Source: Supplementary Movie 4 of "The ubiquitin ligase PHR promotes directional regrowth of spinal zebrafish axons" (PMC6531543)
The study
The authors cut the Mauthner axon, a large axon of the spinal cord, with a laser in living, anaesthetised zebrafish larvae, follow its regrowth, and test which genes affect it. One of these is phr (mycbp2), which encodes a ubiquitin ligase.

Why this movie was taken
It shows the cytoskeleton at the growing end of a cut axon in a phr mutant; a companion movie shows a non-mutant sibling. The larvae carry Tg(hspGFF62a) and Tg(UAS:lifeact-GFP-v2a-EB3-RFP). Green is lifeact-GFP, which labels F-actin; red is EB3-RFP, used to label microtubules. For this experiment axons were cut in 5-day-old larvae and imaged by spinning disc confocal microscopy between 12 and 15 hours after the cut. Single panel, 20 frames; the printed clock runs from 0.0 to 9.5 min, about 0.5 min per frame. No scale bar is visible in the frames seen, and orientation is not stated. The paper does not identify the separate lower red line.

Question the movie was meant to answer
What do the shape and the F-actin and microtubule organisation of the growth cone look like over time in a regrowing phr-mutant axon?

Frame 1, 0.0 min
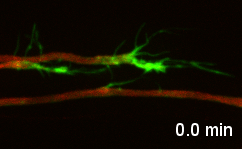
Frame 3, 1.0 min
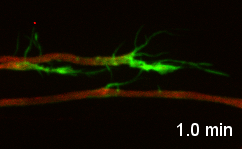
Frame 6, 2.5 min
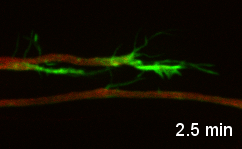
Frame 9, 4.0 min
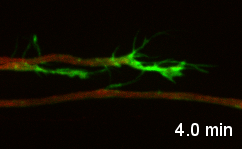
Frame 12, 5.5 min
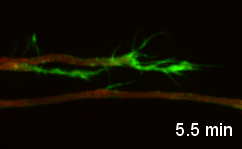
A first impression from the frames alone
The swelling on the thinner process may be an actin wave moving along an existing thread, not a growing tip. Seen: in frame 1 a fine lifeact thread already continues well ahead of the swelling, toward the underside of the shaft. Over about 5 min the dense actin shifts forward along this thread without the thread clearly lengthening. It then stalls, and a second clump is left near the starting place with a dim gap between them. Established: growth-cone-like actin waves that travel along neurites are known from cultured neurons. Inference: a wave moving along an existing thread, followed by a second accumulation, fits as well as the notes' reading of a second growing tip that later stalls. If so, a regrowing axon in the living larva carries mobile actin packages behind its main front.

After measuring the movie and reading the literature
Side-branch swelling looks like an ordinary growth cone
In a regrowing zebrafish axon, the actin swelling on one thin side branch moves forward together with the end of the branch's red label, as two other tips did, so it is more likely a second growth cone than an actin wave, although without a membrane marker this cannot be settled.

Is the bright actin swelling on the thin branch a growing tip, or a wave of actin on a process that already exists? The deciding test, a membrane marker, is missing, so the answer is a likelihood from one branch in one larva.

Most of what the first reader saw is there. A fine lifeact thread lies ahead of the swelling from the first frame. Dense actin moves forward by about 17 pixels in 4 minutes, then stalls, and a gap opens behind it. The thread is uneven and may be two overlapping filopodia.

The red label adds what the first reading left out. It fills the branch up to the swelling, ends there, and its end advances with the actin. Filopodia elsewhere have almost no red at equal green brightness, so this is not bleed-through. The same joint advance occurred in 3 of 3 tips where I compared both channels, in two larvae: this branch, the main cone of the same axon, and a side branch in the sibling, by 11 pixels after drift correction. The main cone also advances over ground already spanned by filopodia. A thread ahead of a swelling is therefore normal here and is no evidence for a wave.

The limits are real. When the gap opens, a stretch of branch that had carried red becomes as dim as the thread, so a thinned neurite and a filopodium cannot be told apart. Cultured actin waves widen the neurite and carry microtubules, so joint movement does not exclude a wave. I put an ordinary second growth cone at about 70% and a wave at about 20%.

The second clump was said to be left near the starting place. It forms there, but its peak then steps back by 12 pixels over frames 13 to 17 while a side spur stays still. It then merges with an accumulation that was present throughout, and profile correlation from frame 16 on points slightly forward. Rearward transport and simple re-assembly of actin both remain possible. No such clump was seen in the one sibling branch.

The paper does not discuss the swelling; both figures of this axon crop it out, and its growth cone figure shows the sibling's two ends. The nearest published case is that of actin blobs moving both ways in living fly dendrites, at a similar speed. What would be new is one possible rearward clump in a regrowing axon, over five frames. Filming for an hour with a membrane marker, in several mutants and siblings, would decide both points.

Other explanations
1. Anterograde actin wave along an existing thin neurite (first reader). About 20%. For: thread present from frame 1; actin leaves the start region; a second accumulation follows; thinned neurite and filopodium look alike in red. Against: the branch's visible red ends at the swelling; 2 other tips of 2 do the same; the second clump is not seen to travel outwards as a further wave in frames 13-17; ~0.9 µm/min is below the 2-3 µm/min given for cultured waves, a weak point since the main cone here also moves at ~1.1.

2. Actin blobs moving both ways (as the whole sequence, about 5-8%; for the rearward clump alone, about 35%). For: peak 61 to 49 in frames 13-17 with a stationary spur, near the 1.4 µm/min of fly dendrites. Against: one event, 5 frames; correlation from frame 16 on gives +3 to +4 px.

3. Second clump as local thinning, pinching or re-assembly rather than transport (about 45% for that part). For: green and red both leave x~68; actin brightens at the standing spot x~38-42 while it fades at 55-60, which could look like movement. Against: single peak passes 57, 55, 49 in order.

4. Artefact, under 5%: drift, bleed-through and repeated frames checked; a local focal change could deepen the gap and was not testable.

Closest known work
Nearest: PMC6168249 (opened, passages): in living fly dendrites actin blobs move both ways at 1.4 µm/min, split and stall. Same: speed, rearward motion. Differs: dendrites, many events (404 blobs), no injury. Left as new: at most one possible rearward clump, 5 frames, in a regrowing zebrafish axon.
PMC6531543 (source, opened): multiple sprouts and cones per regrowing Mauthner axon, the likely identity of the swelling.
PMC5741660 (opened): cultured waves, 2-3 µm/min, from the neurite base, separate tip cone.
PMC4805541 (opened): waves widen neurites and carry microtubules; culture.
PMC13538037 (opened): in slices polarized axons did not acquire waves; retrograde waves from growth cones in cultured neurons after local ARP2/3 inhibition.
PMC3121664 (opened): living zebrafish sensory axons with growth-cone-like protrusions and scattered F-actin patches; development.
Searches showed no title on actin waves in regenerating axons in vivo; open papers only.

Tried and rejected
1. My first reason for dropping the late correlation values ("search window ran out of range") was wrong: the window was in range. The values (+3 to +4 px from frames 16-17) are now reported as evidence against rearward movement after frame 16.
2. Rearward shift of 16 px: withdrawn; ridge-following peaks give 12 px in frames 13-17, then merging with a standing spot.
3. Sibling advance of 17 px: corrected to 11 px after drift correction on static debris.
4. Red as bleed-through: rejected. The main-cone ratio 0.11-0.13 was unsuitable, since that area holds red of its own.
5. No red ahead as proof of a filopodium: rejected, the gap segment loses its red too.
6. First sibling kymograph missed the branch; redone.
7. Red budget: bleach-corrected total drifts from 3509 to ~5000, too rough to show transport.

